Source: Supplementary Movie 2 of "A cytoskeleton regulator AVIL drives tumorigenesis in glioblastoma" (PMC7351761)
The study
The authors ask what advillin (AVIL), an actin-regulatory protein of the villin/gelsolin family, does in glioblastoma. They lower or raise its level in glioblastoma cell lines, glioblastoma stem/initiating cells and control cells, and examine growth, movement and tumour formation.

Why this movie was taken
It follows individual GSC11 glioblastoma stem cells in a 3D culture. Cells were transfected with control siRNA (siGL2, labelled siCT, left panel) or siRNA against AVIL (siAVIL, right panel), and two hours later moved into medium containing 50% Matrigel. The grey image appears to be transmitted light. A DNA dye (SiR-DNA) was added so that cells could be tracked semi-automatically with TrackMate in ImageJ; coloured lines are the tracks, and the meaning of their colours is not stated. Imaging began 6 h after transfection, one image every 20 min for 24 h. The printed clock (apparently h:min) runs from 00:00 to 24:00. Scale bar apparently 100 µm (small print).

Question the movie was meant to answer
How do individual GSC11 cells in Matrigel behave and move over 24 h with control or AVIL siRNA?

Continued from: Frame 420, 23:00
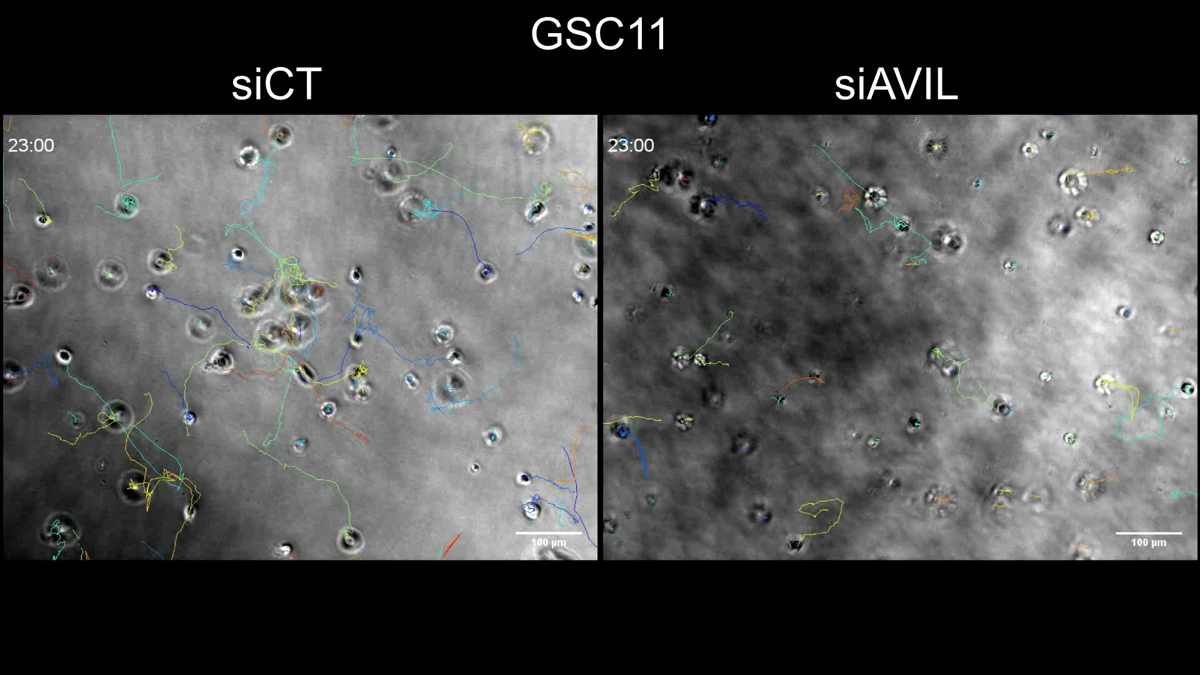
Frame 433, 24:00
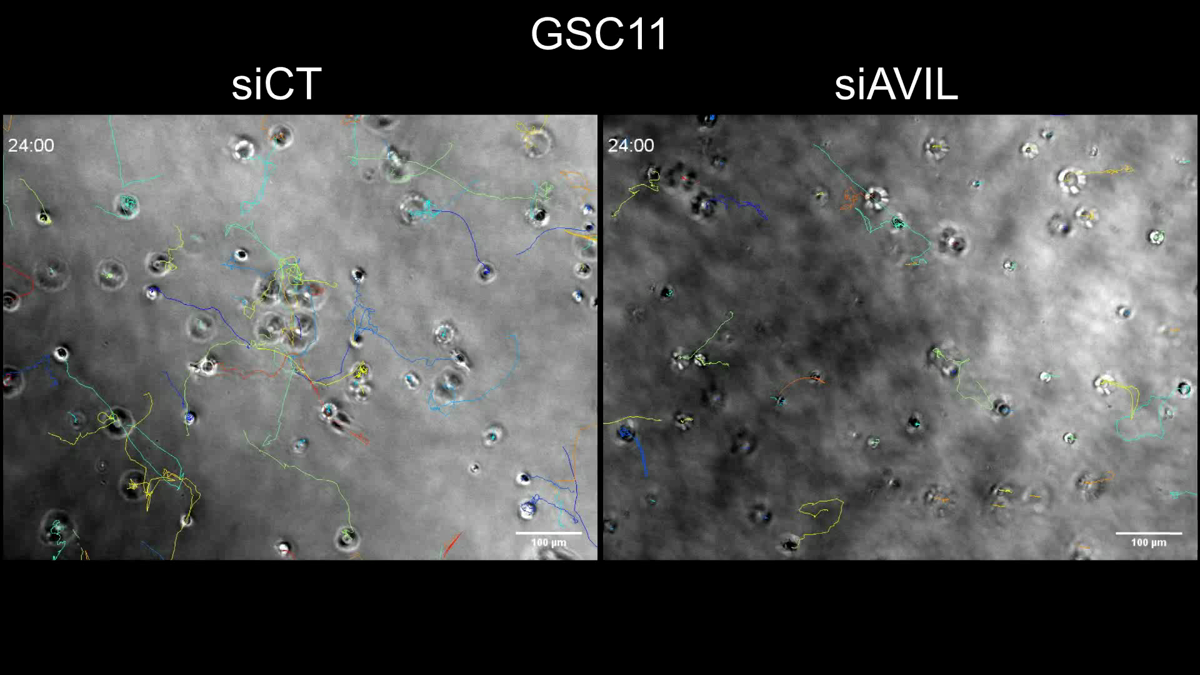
The shuttling control GSC11 cell reverses again. After holding still until 23:20, the spindle retraces its path: by 23:40 it lies against the round cell, and by 24:00 it has passed it, about 90 µm from where it began the hour. This shows a cell can stay elongated yet swap front and rear, probably by relocating actin assembly and contraction along gel already loosened. The lowest cell of the central group moves another 20 µm sideways, and right of centre a control cell appears dark and stretched.

With siAVIL, about 30 h after transfection, most cells stay within roughly 5-10 µm and look intact.

Over 24 h, the drawn tracks in the control field add up to roughly two and a half times the length of those in the siAVIL field, and more control cells made long or repeated excursions. That ratio is similar in the first and second 12 h, so the gap opened early and did not widen as knockdown should have deepened. Fewer, shorter moves fit advillin supporting sustained protrusion or traction more than survival. The early, steady gap could equally reflect differences in gel or starting health; each condition is one field, and knockdown is not measured here.

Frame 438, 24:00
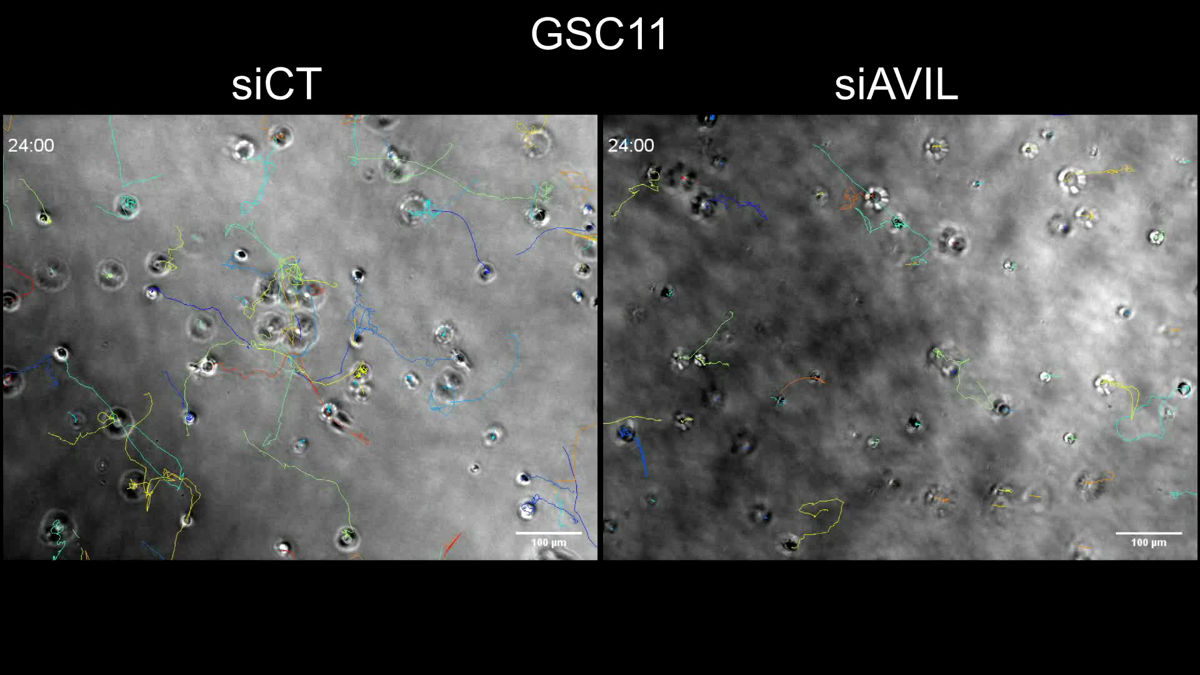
No biological time has passed for the GSC11 cells: the clock stays at 24:00 and every cell and track is unchanged in both panels, so this is the final image held on screen. The stillness is not a resting phase in either condition, and the last control cells seen crawling cannot be said to have stopped.

The held tracks still suit the earlier reading. Control cells have left more long, branching or retraced paths, while most siAVIL cells sit near short ones, although a few treated cells also travelled far. Those exceptions show that some cells in the treated group could polarize and pull through Matrigel, perhaps with residual advillin or other actin regulators. The cells that remain look intact, but recording ends about 30 h after transfection, so later effects on survival or growth are untested. My suggestion that advillin supports movement more than survival therefore applies only to this window.

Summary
GSC11 cells appear to move through Matrigel in bouts: a cell polarizes, extends a process, pulls its body after it, then rounds up and rests. In other glioma work, actin assembly, integrin grip and actomyosin contraction drive this cycle; none is labelled here. Nearly all cells began rounded at 00:00. By 03:20 several control cells were crawling, and by 11:20 long, diverging tracks crossed their field. One control cell stayed put for hours with processes pulled out at both ends, then lost one and crawled off by 14:00. Others met, slid past and left neighbours, and one spindle shuttled past the same round cell between 16:20 and 24:00. Many nevertheless stayed nearly still.

With siAVIL, fewer cells travelled. One covered about 150 µm by 06:20, turned onto a blurred neighbour by 11:20, stopped there, and later only crept. Others made directed moves or reversals at 13:00, 15:40 and 20:00, so treated cells could still polarize and pull. Late steps were mostly short, without obvious widespread fragmentation. Reduced advillin may make sustained protrusion or traction harder.

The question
The movie answers this partly. Individual control cells migrate intermittently and turn often, and several travel far. Most siAVIL cells stay near where they began, with a mobile minority. Total drawn track length is roughly two and a half times greater in the control field. The gap is visible by about 04:00, 10 h after transfection, and is similar in the first and second 12 h. A deficit caused by gradual loss of advillin might be expected to deepen, so an early, steady gap leaves differences in gel, depth or starting health open. There is one field per condition, knockdown is not shown, movement in depth is hidden, and overlaps may confuse tracks. Speeds, mobile fractions and replicates are needed.

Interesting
1. Cells in both conditions retrace their own paths: the control spindle at 16:20–24:00, a blurred control cell rocking about 30 µm each way at the bottom edge until 20:40, and siAVIL cells at the lower left and right edge between about 09:00 and 15:40. They may leave loosened channels that make reversal easier, or swap front and rear by actomyosin contraction, as oscillating glioma cells do on narrow tracks (PMC3972233). The retracing is clear; the cause is a guess. Imaging labelled matrix, with and without protease or myosin inhibitors, would test this.

2. The central control cells, scattered at 00:00, form a tighter group by 21:00–24:00, although members still leave. Small siAVIL groups also gather, near the upper left, so gathering is not confined to control. Adhesion or attraction could draw cells together; chance, division and overlap in depth remain possible. Confidence is low to moderate. Three-dimensional lineage tracking, comparison with random encounters and adhesion blocking would help.

3. Several siAVIL cells with smooth rims at 00:00 look scalloped at 17:00–24:00, but some stationary control cells also gain beaded rims from about 20:00. Blebbing or stress shared by both cultures, or a change in focus, is therefore more likely than an advillin effect on the cortex. Confidence is low. Membrane, actin and caspase reporters in three dimensions, counted in both conditions, could distinguish these.

